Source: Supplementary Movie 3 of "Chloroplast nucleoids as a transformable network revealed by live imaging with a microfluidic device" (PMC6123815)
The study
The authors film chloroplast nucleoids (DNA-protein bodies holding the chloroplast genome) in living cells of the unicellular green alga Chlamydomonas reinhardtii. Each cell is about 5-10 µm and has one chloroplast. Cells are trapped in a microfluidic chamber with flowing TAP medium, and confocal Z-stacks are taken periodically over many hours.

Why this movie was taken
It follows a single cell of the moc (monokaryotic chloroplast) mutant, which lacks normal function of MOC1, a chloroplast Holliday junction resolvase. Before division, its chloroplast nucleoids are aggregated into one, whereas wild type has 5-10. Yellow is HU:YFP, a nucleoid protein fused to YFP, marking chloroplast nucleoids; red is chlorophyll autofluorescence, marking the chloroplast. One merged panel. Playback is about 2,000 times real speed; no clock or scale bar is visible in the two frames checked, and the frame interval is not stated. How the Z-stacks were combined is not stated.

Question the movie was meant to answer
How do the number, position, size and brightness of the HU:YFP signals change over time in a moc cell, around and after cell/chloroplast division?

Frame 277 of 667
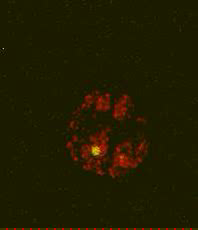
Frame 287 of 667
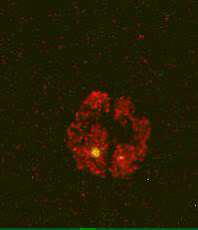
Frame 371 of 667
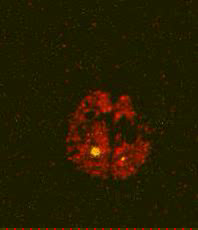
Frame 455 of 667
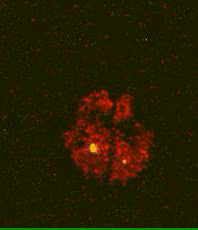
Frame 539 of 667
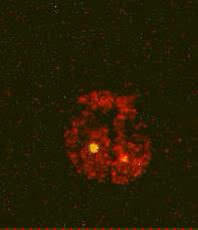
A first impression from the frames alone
A second minute HU:YFP body travels inward and fuses with the new nucleoid. Seen: a faint point on the outer flank (recognisable at 419-438 and 476) approaches the small nucleoid. By 514 that nucleoid is broad and irregular, by 533 it is one rounder spot, and no separate flank point remains. The notes found the merged signal higher by about what the incomer carried. Inference: nucleoids can still meet and join without normal MOC1 function, while separation seems rare. Such one-way joining could by itself produce the single-nucleoid state.

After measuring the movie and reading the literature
Two tiny chloroplast DNA bodies merge (already published)
In one filmed algal mutant cell, a second faint chloroplast DNA-protein speck appears at the edge of the daughter chloroplast that got no visible DNA body, drifts inward and joins the first new speck, as the authors themselves describe and plot.

What fails comes first. The claim that the merged nucleoid gains about what the incomer carried is not established: the fitted step at the merger (+275) is matched or exceeded at 9% of 65 control breakpoints, which scatter with SD 193. No 3D data are available, so contact is judged in projection. And the broader idea, that one-way joining alone makes the single-nucleoid state, is not supported.

The event itself is there: one merger, in one daughter, of one cell. After this moc cell divides, one daughter chloroplast keeps the large nucleoid and a first small HU:YFP body grows in the other. A second, fainter body becomes detectable on the outer flank at about frame 311 and can be followed until about 491. Its distance to the first falls slowly from about 28 to 16 pixels, then from 15 to 5 pixels between 493 and 505, along a dim but continuous streak. The new nucleoid becomes lopsided (elongation about 1.3 against 1.07) and is rounder by 531-541, though values up to 1.23 recur later. Averages over 50 frames show the outside body before the merger (z 6.2) and nothing comparable in three windows after it (z 3.2-3.5). No frame shift was found in this interval. Merging is the best reading, about 85%; passing overhead or fading near contact are the rivals. That DNA joined, and what drove the movement, are untested.

Joining occurs in both moc cells filmed. In Movie 4 about five satellites disappear at a nucleoid, one of them at the old nucleoid, but one small body stays apart in 11 of 11 samples. Wild-type nucleoids also fuse after division and still number several. Fig. 1h and 1l show small specks around the large moc nucleoid during division, so separation may be less rare than the first reader thought. No fusion or fission rate was measured in either genotype.

All of the core is in the source paper. Its text says that a second nucleoid emerged at +5:10 and that the two approached and merged. Fig. 3a numbers both bodies in this same cell, Fig. 3b shows the tracks joining, and the movie legend says that the signals "emerged and fused". Supplementary Fig. 2 offers fibres and supercoiling as the mechanism. The nearest other opened paper, on mitochondrial nucleoids, finds attachment balanced by detachment. Only the speed change in the last approach is left over, from one event, and its bend is already in the printed kymograph. This is a correct reading of a published result, with an extension that the data do not carry.

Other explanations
1) Passes above or below in projection (about 9%). For: Z handling not stated, intensity gain not significant. Against: nothing emerges outside through 657 (z 3.2-3.5) and the nucleoid re-rounds.
2) Fades or leaves the volume just before contact (about 6%). For: its peak falls from 65 (487) to 38-41 (495-499). Against: a dim continuous streak reaches the nucleoid at 499-505 and a lobe appears on that side. Faster motion or depth change would also dim it (inference).
3) Noise or compression speckle: below 1%; about 180 frames of track, and Fig. 3a,b of the paper.
4) The brightening is only steady growth: not excluded; concerns the intensity claim, not the track.
5) The bodies were already joined by an invisible fibre that contracts. Not excluded, untested; this is the authors' model (Supplementary Fig. 2).

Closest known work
PMC6123815 (source, opened): the same event in the same cell, stated and plotted; only the numbers on the last approach and the intensity test are additional.
PMC5595809 (opened, passages): HeLa mitochondrial nucleoids attach and detach at similar rates. Same: live meeting of nucleoids. Differs: organelle, timescale, reversibility.
PMC7078210 (opened, passages): MOC1 structure; cites the nucleoid segregation defect; no fusion imaging in the passages read.
PMC4154389 (opened, passages): plastid nucleoid review; no fusion event in the passages read.

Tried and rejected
Intensity gain as proof of fusion: rejected after 65 control breakpoints. Stage jump as cause of the approach: none found between 371 and 539 at the breakpoints checked. Search for a body re-emerging: nothing outside the nucleoid; bright pixels at its very edge at 591 and 651 (z 5-6.5) look like halo or a tiny adjoining particle and did not separate. Test for joining as inevitable in moc: contradicted by the one persistent body in Movie 4. Five literature searches gave no other film of chloroplast nucleoids fusing in moc; the search covers only open papers.

